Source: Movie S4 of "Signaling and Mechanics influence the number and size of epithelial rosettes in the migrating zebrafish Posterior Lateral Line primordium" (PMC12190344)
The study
The authors alter how cells of the migrating primordium move, film living, anaesthetised embryos, and examine epithelial rosettes, recognised by their apical constrictions. They also build computer models.

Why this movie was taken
To map cell speed after broad induction of the chemokine cxcl12a (sdf1a). The embryo is Tg(cldnb:lyn-egfp); TgBAC(cxcr4b:h2a-mcherry); Tg(hsp:sdf1a), heat-shocked at 27–28 hpf (37.5°C, 20 min); imaging began within 10 min of its end. Top: membranes (lyn-EGFP), warmer colour = stronger signal. Bottom: nuclei (H2A-mCherry) coloured by particle image velocimetry, warmer = higher velocity in the direction of migration. Migration is caudal, apparently to the right. Spinning-disk confocal, one image per 5 min for about 14–16 h; the stage was shifted by hand and images stitched. No clock or scale bar is visible in the frames supplied.

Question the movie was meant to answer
How do cell velocities along the primordium, and its apical constrictions, behave over time after the heat shock?

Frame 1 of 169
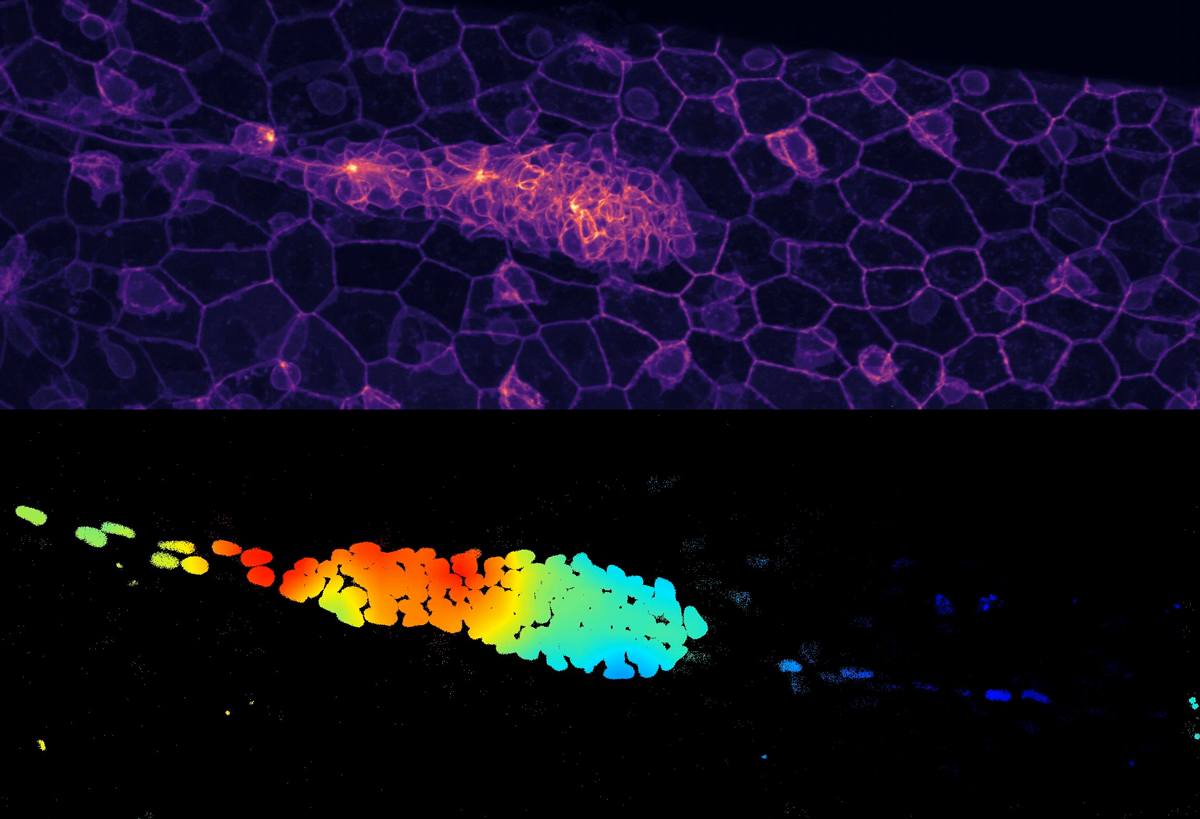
The posterior lateral line primordium is a cohesive cluster of over a hundred cells that migrates beneath the skin, whose large polygonal cells also carry lyn-EGFP. In normal embryos, a stripe of Cxcl12a marks the path. Cells sense it through Cxcr4b, while the scavenger receptor Ackr3b (Cxcr7b) removes ligand at the rear, so the primordium generates its own gradient. Fgf signalling behind the leading zone organises cells into rosettes, which are later deposited as neuromasts. The heat shock should make cells throughout the embryo produce Cxcl12a, swamping that directional cue and testing whether rosettes persist when migration is disturbed.

The primordium is still compact and elongated toward the tail. Lyn-EGFP concentrates at two clear foci in its trailing half, where membranes converge as expected of apical constrictions, with a less resolved concentration nearer the front. Behind it, a file of elongated nuclei probably belongs to interneuromast cells. These also read fast, so they are still trailing after the primordium rather than already settled along the route.

Velocity is already uneven: trailing cells move caudally faster than leading cells, implying that the rear is closing on the front. Early loss of guidance at the front could explain this, but so little time has passed that ordinary fluctuation or a general response to heat and handling is equally possible.

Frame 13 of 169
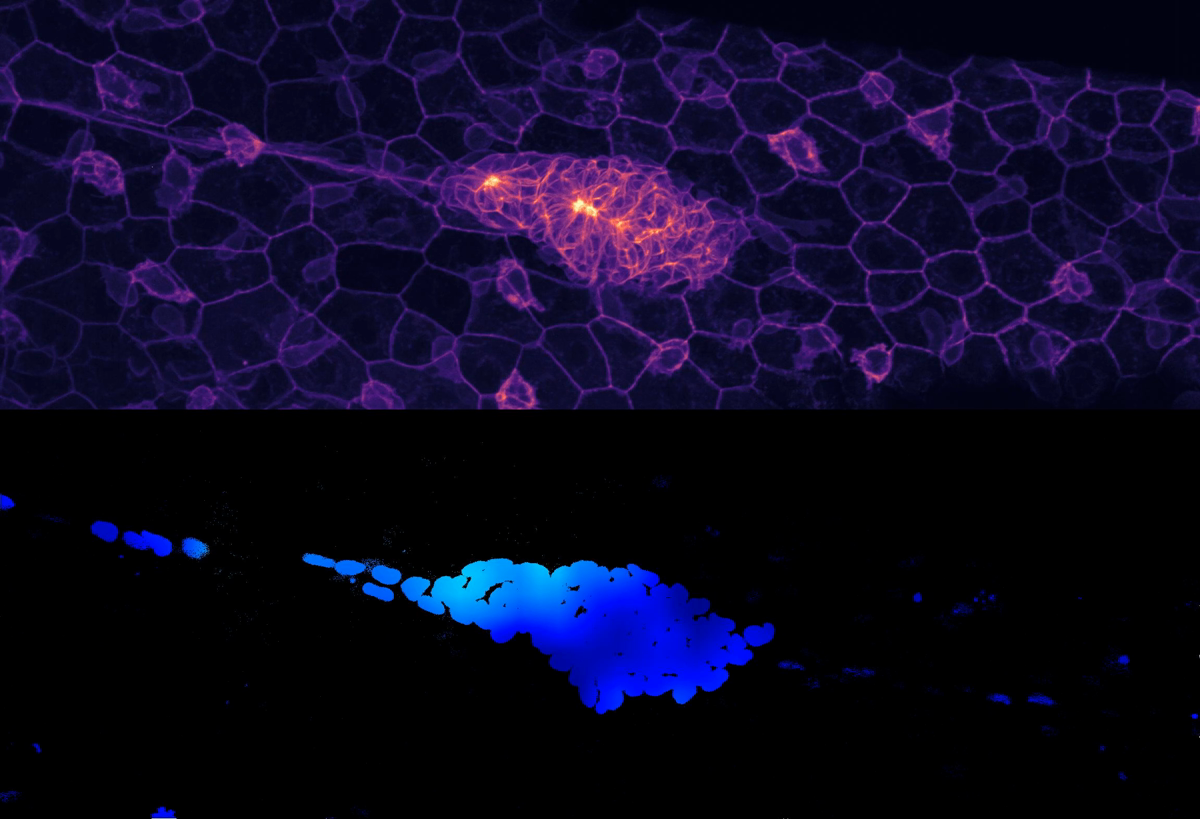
The primordium is losing its caudal drive, and its front reaches near-stillness first. Over about 25 minutes the leading cells fall almost to the speed of the stationary nuclei ahead. Trailing cells slow too, but about 10 minutes later they settle at a modest pace and keep coming. With the rear closing on a nearly stalled front, the primordium becomes shorter and broader, and leading cells bulge to one side rather than along the path.

The progressive, sustained drop makes brief fluctuation less likely than it seemed at first. Its timing fits newly secreted Cxcl12a swamping the self-generated gradient, which would leave leading cells without direction and followers carried on by residual pull or gradient. Heat stress remains possible without a heat-shocked control.

The crowding rearranges the rosettes. The trailing focus survives and closes on the central one by about a third. The central focus runs into a smaller focus just ahead of it: the two are about a cell apart after 25 minutes and almost touching by the hour, with another small focus next in line. Neighbouring rosettes are therefore probably joining around one centre, so the central focus brightens at least partly by coalescence. Cells rounding up in the leading half divide, so proliferation continues as migration slows. Behind, the interneuromast nuclei follow for about 40 minutes and then stop, opening a gap in the file.

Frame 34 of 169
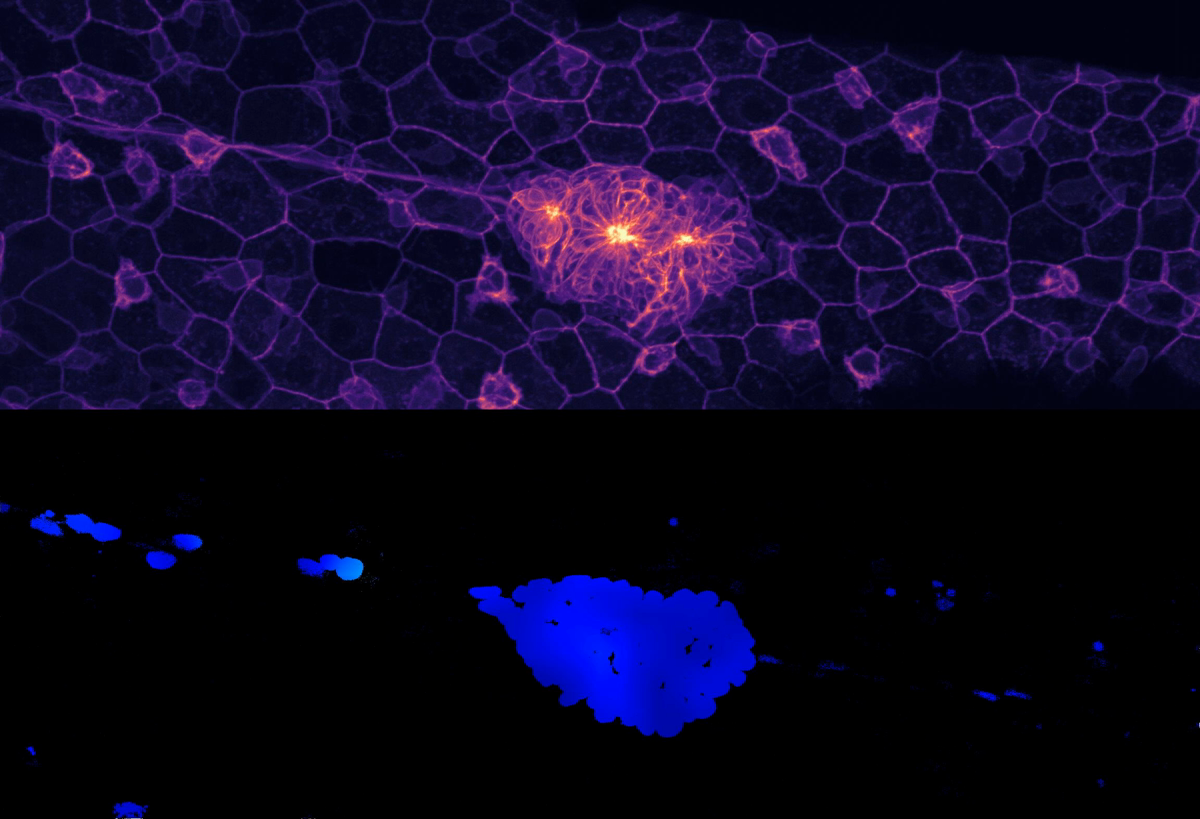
The primordium's front has stalled almost completely over these 105 minutes, yet the cluster is still organising its epithelium. The trailing cells lose most of their remaining speed lead in the first half hour or so. After that, only small, shifting differences in velocity remain, as expected if no group of cells has a stable directional cue. The leading tip pulls back slightly and ends with no net advance, while the trailing rosette closes in by about a quarter of the cluster's length. The cluster is now shorter, deeper and bulging ventrally, probably because cell–cell cohesion rounds a group no longer stretched by its leaders.

The central focus completes its merger with the two smaller foci ahead of it within the first 20 minutes, and many cells now radiate from it like spokes. A fainter convergence further forward then condenses into a separate, third focus. This geometry makes true apical constriction likelier than crowding alone. Fgf signalling is probably still active, so rosettes can persist, join and form anew without sustained migration. Branched bright membranes in the ventral bulge may be cells not yet resolved around one centre.

The gap to the interneuromast file has widened, leaving only a short tail attached to the primordium.

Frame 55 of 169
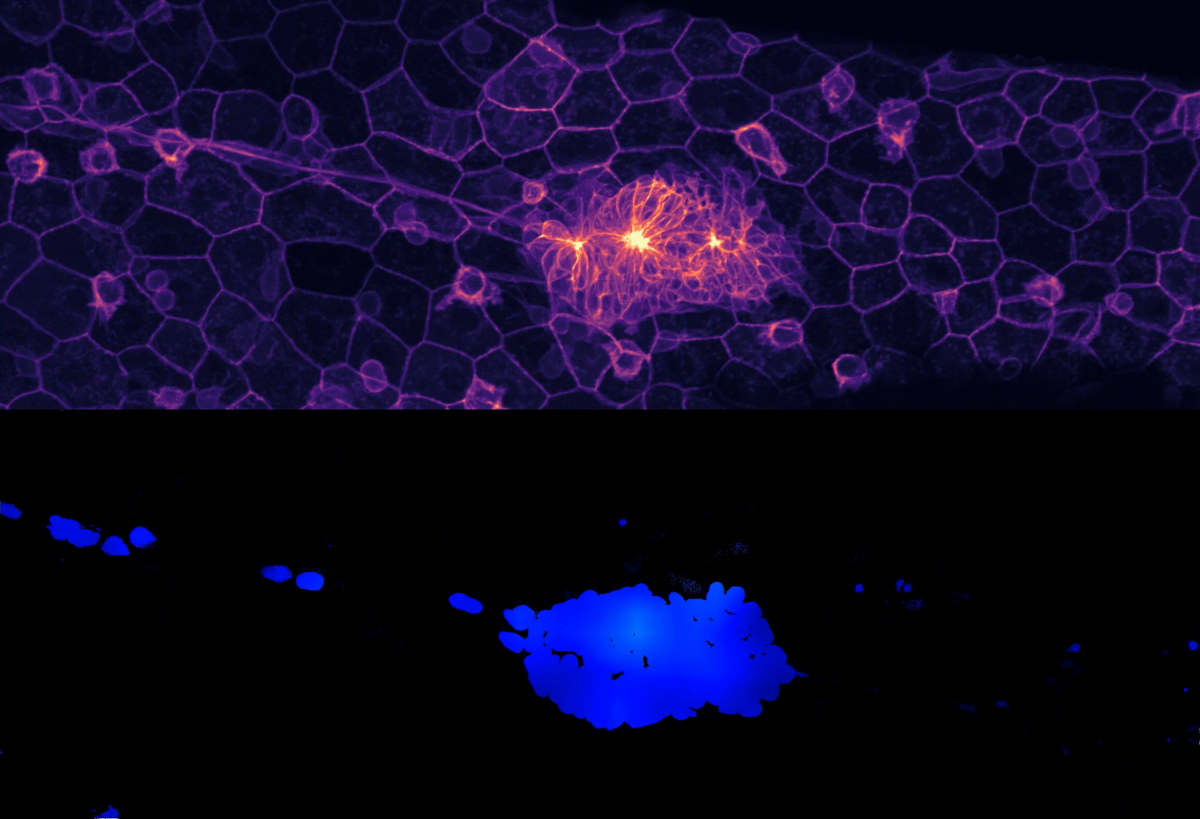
The primordium has not stopped altogether: it creeps caudally while its direction remains unstable. Relative to the skin cells, the cluster and its rosettes advance by about 15% of the cluster's length in 105 minutes. Behind it, one nucleus leaves a small group in the interneuromast file and moves caudally toward the primordium, coming to rest just behind its tail. An interneuromast cell can therefore still migrate along the path while the main cluster barely moves.

Leading cells extend a blunt point that then retracts, and cells at the dorsal front edge later push outward. Velocity peaks are brief and change location, as if cells still move but no longer agree on a heading. This would fit flooded or uneven Cxcl12a, though ligand is not shown.

All three apical foci persist in order, with long membranes fanning from the central one, which supports constriction independent of fast migration. The branched ventral membranes have dispersed rather than forming a fourth focus, and the ventral bulge has flattened, so those cells have probably been rearranged within the cluster.

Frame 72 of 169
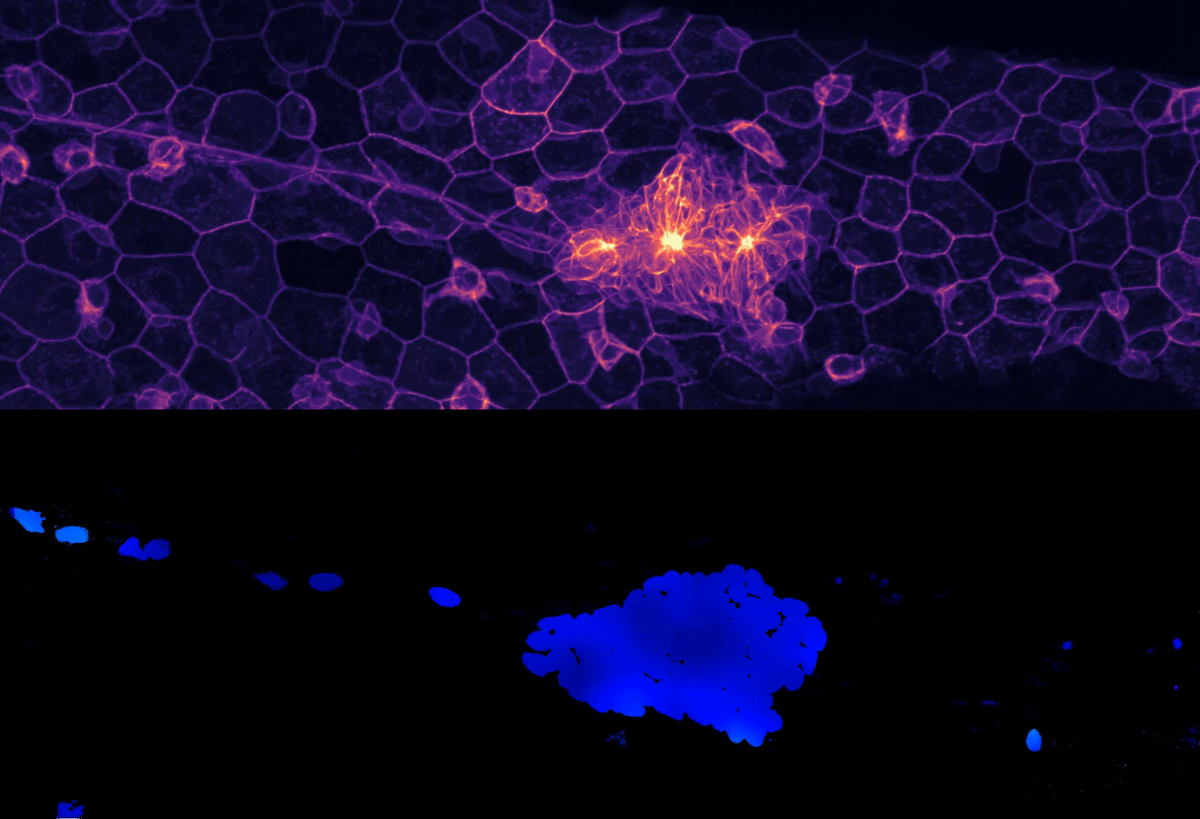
The primordium is changing shape more than it is travelling. Over these 85 minutes, the cluster creeps caudally by roughly an eighth of its length relative to the overlying skin cells, while its rear narrows and its front broadens, turning an oval into a wedge. One leading cell pokes ahead and holds its place until neighbours catch up; later, cells at the ventral front corner push out. Velocity peaks are weak and move from the ventral edge to the rear, then toward the front. Cells therefore still appear motile and cohesive but without a lasting shared heading, consistent with a disrupted Cxcl12a gradient.

All three apical foci advance with the cluster, keeping their order and roughly their spacing. The leading one is now clearer, with membranes radiating from it, so its rosette has probably continued to mature. At the trailing focus, membranes are drawn out along the axis around a rounded cell that sits against it, perhaps a differentiating or dividing cell rather than a sign of tension. Its cells remain attached and no neuromast has been deposited.

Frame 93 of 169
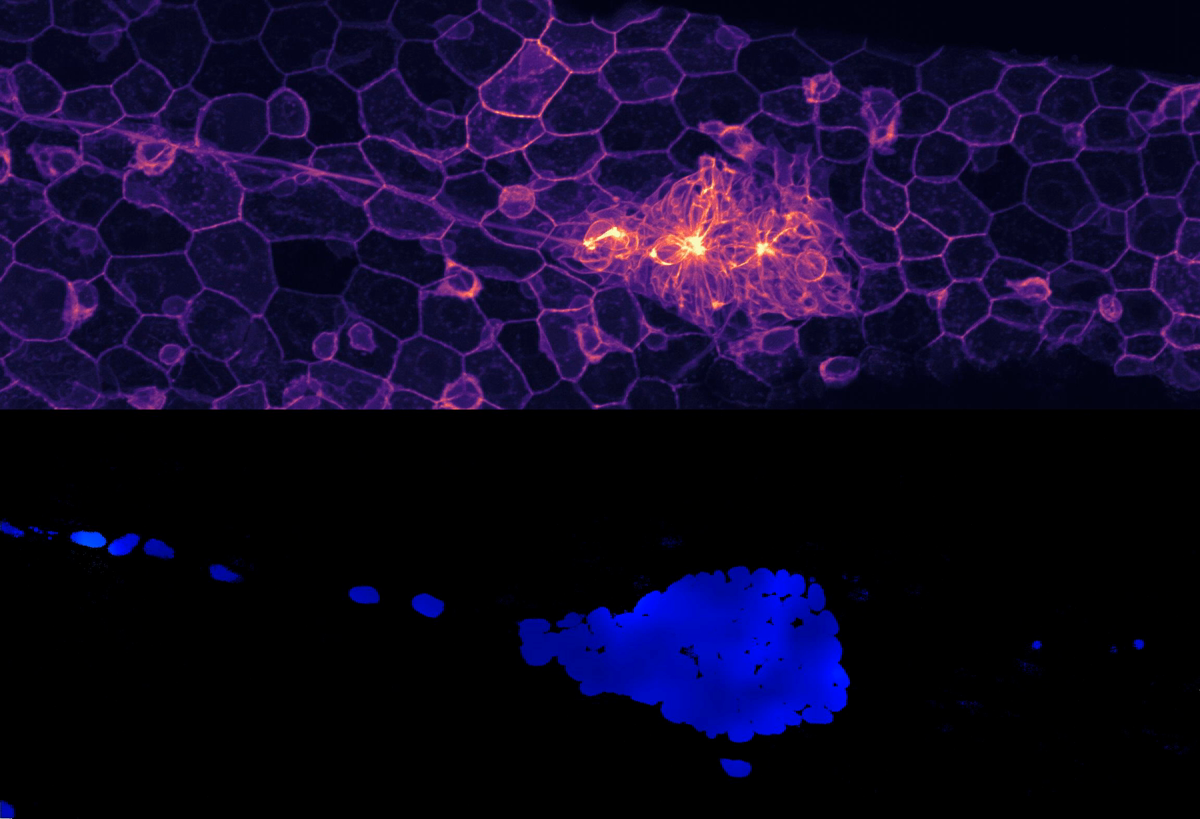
The primordium is beginning to lengthen again: its front creeps caudally by about a tenth of its length in 105 minutes, while its rear hardly moves against the skin cells. The wedge therefore tapers further, but weak, shifting velocity peaks show no sustained recovery of migration. Poor coupling between a slowly advancing front and a retained rear is one explanation; partial restoration of guidance is possible but not shown.

Cells at the ventral front corner stretch outward, then the projection is withdrawn and the front becomes broad and blunt. One cell at that corner nearly leaves the cluster and then rejoins it. A second, crescent-shaped nucleus approaches from further ventrally and stops just beneath the cluster, so it is probably a wandering Cxcr4b-expressing cell, such as a leukocyte, rather than an escaped primordium cell.

All three apical foci persist. The trailing one lags slightly and now has two bright spots at the ends of a rounded cell, and a similar cell has appeared beside the central focus. Cells at the dorsal front edge round up and divide, and another beside the leading rosette has condensed chromosomes and is about to do so. Proliferation therefore continues while migration is slow. Behind, two neighbouring interneuromast nuclei move apart, spacing out the file.

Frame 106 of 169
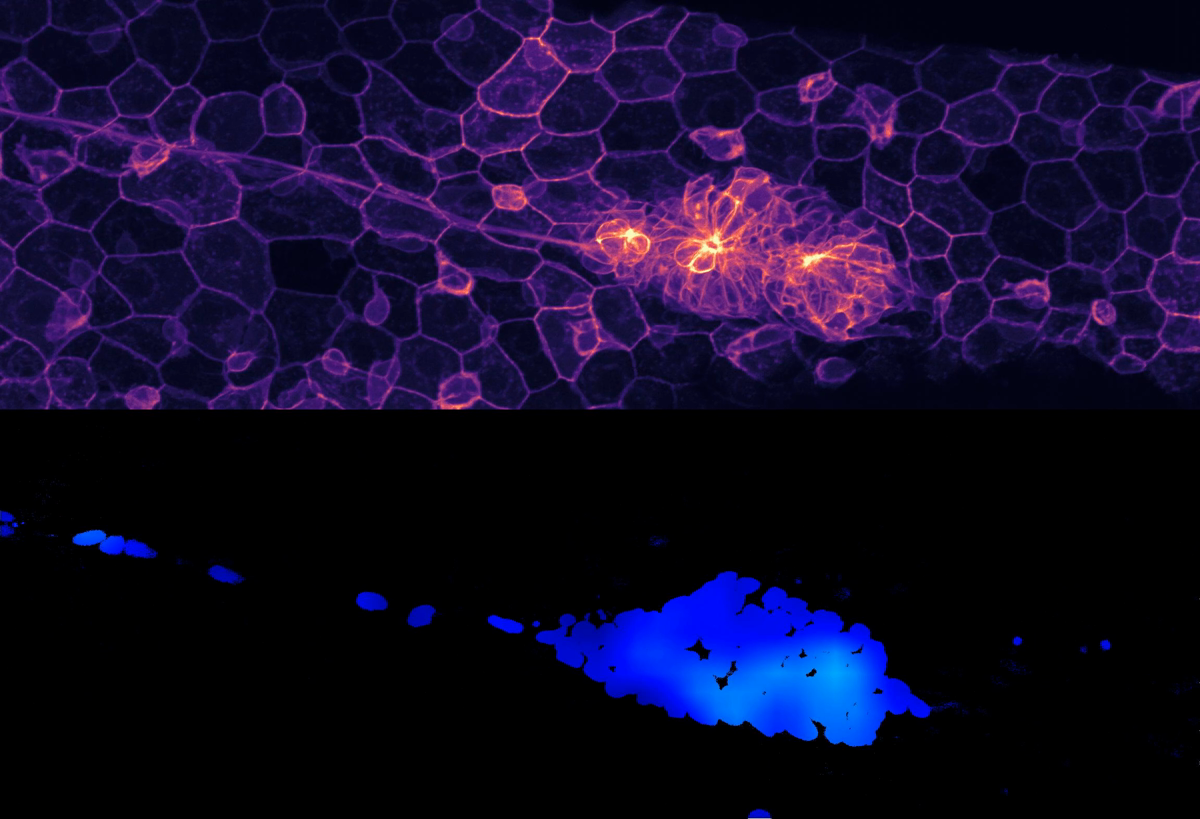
The primordium is regaining some caudal movement, led from the front. Over these 65 minutes its tip advances by about a quarter of the cluster's length and its leading rosette by about a sixth, faster than before, and the blunt front draws into a point. Faster patches first appear at the ventral front corner, shift dorsally and fade, then return dorsally and at the tip and spread across much of the leading half. That breadth suggests better-coordinated movement, probably because Cxcl12a levels are falling and scavenging is rebuilding a gradient, but it is too recent to call sustained.

The leading apical focus advances more than twice as far as the central one, widening their spacing by about 40% as the cluster narrows between them. All three rosettes nevertheless persist, and cells near the central and leading ones go on dividing. The trailing focus is compact again and has kept up with the central one. Only a tail cell is left behind, probably joining the interneuromast file.

The separate ventral nucleus moves away again independently, as expected of a migratory cell such as a leukocyte.

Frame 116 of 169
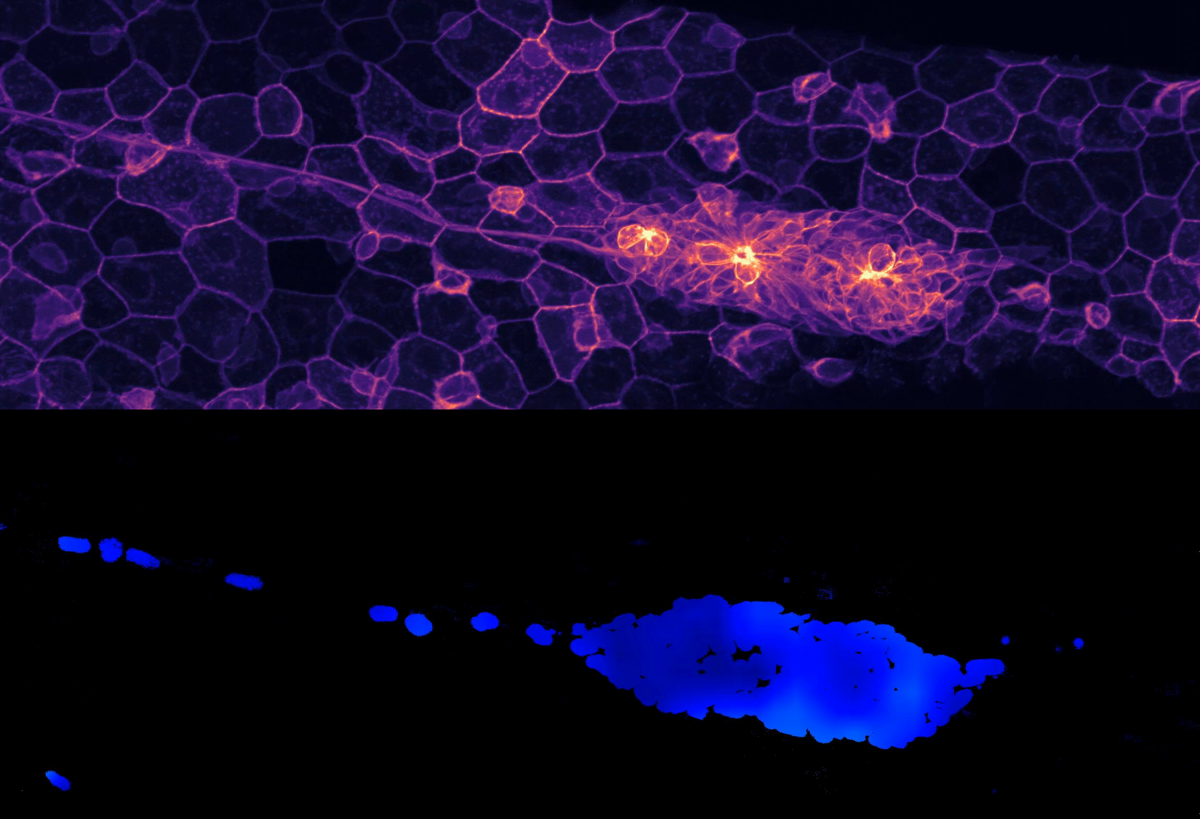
The primordium's caudal recovery is continuing, still led from the front, so the cluster is stretching back toward a migratory shape. Over 50 minutes its tip advances by about a fifth of the cluster's length, faster than before, while the rear lags. The body narrows as its dorsal bulge flattens. Recovery remains unsteady: speed drops across the cluster, rises in separate dorsal and ventral patches, spreads through most of the leading half, then weakens. The tip cells, which had pointed ventrally, now lie further dorsally, perhaps realigning with the endogenous Cxcl12a stripe as a gradient re-forms.

All three apical foci move caudally, the leading one farthest and the trailing one least, so both spacings widen without breaking up the rosettes. Rounded or club-shaped cells abut the trailing and central foci. Those at the trailing focus form a facing pair that holds its shape through these 50 minutes, much longer than the roughly 20 minutes a division takes here. They are more likely hair-cell precursors, since an Atoh1a-expressing precursor sits at the centre of a maturing rosette in other work [PMC5235355]. The round cell beside the leading focus, by contrast, is probably dividing. Another tail nucleus is separating, but no neuromast has been deposited.

